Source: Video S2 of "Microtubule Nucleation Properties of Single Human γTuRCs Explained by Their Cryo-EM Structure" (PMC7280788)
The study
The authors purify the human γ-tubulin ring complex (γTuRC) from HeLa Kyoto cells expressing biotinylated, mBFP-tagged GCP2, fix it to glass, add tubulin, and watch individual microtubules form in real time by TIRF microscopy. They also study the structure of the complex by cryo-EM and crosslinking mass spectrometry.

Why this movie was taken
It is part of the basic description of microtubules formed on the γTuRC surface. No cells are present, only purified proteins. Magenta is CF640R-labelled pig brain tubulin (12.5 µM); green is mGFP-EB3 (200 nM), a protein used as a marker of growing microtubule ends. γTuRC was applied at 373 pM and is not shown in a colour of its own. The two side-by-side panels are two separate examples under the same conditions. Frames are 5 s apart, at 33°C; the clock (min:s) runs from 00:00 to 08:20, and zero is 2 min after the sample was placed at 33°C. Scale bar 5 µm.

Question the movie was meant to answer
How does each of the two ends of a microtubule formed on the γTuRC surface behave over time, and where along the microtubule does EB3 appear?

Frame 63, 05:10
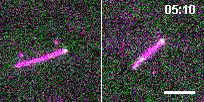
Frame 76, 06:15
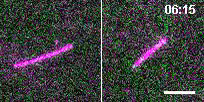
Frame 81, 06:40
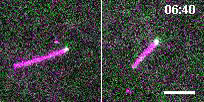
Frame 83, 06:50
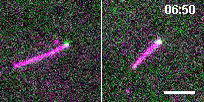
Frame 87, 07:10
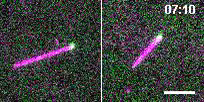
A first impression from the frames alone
Plus end keeps elongating after most of its EB3 has gone, then undergoes catastrophe. Seen: from 05:15 the tip carries about half its earlier EB3 and growth slows. From 05:55 EB3 is little above the shaft level, yet the tip extends from about 9.3 to 10 µm between 05:50 and 06:10. It stalls at 06:15 and then shrinks. Established: EB proteins mark the stabilising young lattice, and comet brightness falls when growth slows. Inference: the tip may be an EB-poor, tapered or few-protofilament extension that grows without forming the EB3 site between protofilaments. It may instead have a very thin cap that fails some 20 s later. Either would separate tip extension from EB3-reported cap size just before catastrophe. Focus or height change at the tip could also dim EB3.

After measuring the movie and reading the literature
Microtubule tip loses EB3 gradually before collapsing
In one of four collapses seen in this movie, the microtubule end slowed and crept forward for about a minute while its EB3 marker faded to almost nothing, a drawn-out version of the already published loss of the EB-binding cap before collapse.

The tests that would decide the mechanism, fast raw recordings of many catastrophes and label-free tip shape, cannot be run on this file. Everything below rests on one event out of four shrinkages on two microtubules.

A growing microtubule carries EB3 where its newest lattice has not yet matured, a region widely taken as the stabilising cap. The question was whether the first microtubule kept growing after this cap had gone.

The stronger claim fails. The advance seen between 05:50 and 06:10 is mainly one step at frame 73, and that frame carries a distinct EB3 spot. Once EB3 is truly at shaft level, extension is 0.04±0.06 µm.

The outline is confirmed. Until about 05:00 the plus end grew at 33 nm/s with bright EB3. Then speed and EB3 excess both halved (to 16 nm/s, and from 72 to 35 units). In frames 72-76 EB3 was 5±5 above the shaft; the end then lost 1.2 µm in 10 s, was rescued and resumed 31 nm/s with full EB3. The second microtubule kept its EB3 at the same times, so focus or bleaching does not explain it. Over frames 68-76 the end grew about 20 nm/s with a third of the EB3 its speed predicts, lower than any other growth window. The three shrinkages of the second microtubule do not repeat this: EB3 was still above shaft in the frame before each.

Was the extension an incomplete wall? The evidence is mixed. Tubulin near the end is up to about 10% lower than in other periods, the later-lost stretch is relatively dimmer than after regrowth (ratio 0.84 against 0.98 and 1.15), and collapse stops where dimming began. Against this, end width hardly changes and is below resolution, the best-matched comparison differs by about two standard deviations, and no rear EB3 comet, the known sign of lagging protofilaments, is seen.

The likeliest reading, an inference, is a cap shrinking during slowed growth until it fails. That is published: Mal3 comets decay before catastrophe (PMC3368265), and cap size tracks speed and stability (PMC4829430). Only the roughly one-minute duration is unusual.

The source paper says only that EB3 tracks growing plus ends. One Fig 2E kymograph appears to show a second example, uncommented and unmeasured. Fig S4 was not viewed. This is a real but ordinary pre-catastrophe cap loss.

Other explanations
1. EB-poor tapered or incomplete extension (about 22%). For: mean tubulin 0.5 µm behind the end is 132 at 72-76 against 146-149 in other periods, and 115 against 127-129 at 0.16 µm. Core tip ratio 0.973±0.02 against 1.01 before, 1.06 after and 1.05 on microtubule 2 at the same time. In the later-lost stretch at 8.7-9.2 µm the unsaturated wings are 85±5, against 89±5 (83-87) and 106±2 (88-101), while the control stretch at 7.2-8.2 µm goes the other way (101, 91, 92); the ratio is about 0.84 against 0.98 and 1.15. Collapse stops at 8.41 µm, where dimming began (8.33-8.41). Against: fitted end width 0.19±0.02 against 0.14 µm is below resolution and was already 0.19 at 61-71; wing tip ratio 0.88±0.05 is within the movie's range; the nearest-matched comparison (83-87) differs by only about 2 sd; no rear EB3 comet seen.
2. Tip lifts out of the TIRF field or focus (about 3%). Against: tip tubulin falls at most about 10%, EB3 excess by over 90%; microtubule 2 keeps its EB3.
3. EB3 simply proportional to speed plus noise (about 5%). For: frames 61-72 lie on the line and strict EB3-free growth is not significant. Against: frames 68-76 lie below every other growth window.

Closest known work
Nearest: PMC3368265 (Maurer 2012, opened at passages): Fig 7, 62 catastrophes; Mal3-GFP comet begins to decay several seconds before catastrophe and is strongly reduced at it. Same: EB comet lost before catastrophe. Left as new: only a longer (about 1 min), speed-uncoupled decline in one γTuRC-nucleated microtubule with EB3.
PMC4829430 (Duellberg 2016, opened in part): growth speed, EB cap size and stability correlate; catastrophe at about 29% of initial Mal3 signal. Differs: growth stopped by washout.
PMC6035287 (Aher 2018, opened in part): EB3 tip repair with lagging protofilaments and a rear comet. Differs: no rear comet seen here.
PMC8713758 (Rai 2021, opened in part): pre-catastrophe state with EB3 decay and split comets. Differs: stabilising drugs.
PMC6398475 (abstract only): EB signals correlate with assembly rate.

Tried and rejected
- First length fit replaced by a curved 2D fit; same time course for microtubule 1. Microtubule 2 dropped after frame 91, where the fit failed.
- Tip width and tubulin ratios: mixed, weakly in favour of thinning, not decisive.
- Global focus or illumination loss: rejected using microtubule 2.
- Fig 2E could only be viewed, not measured.
- My first version called the taper tests simply inconclusive; the profile and wing values that favour thinning are now listed.

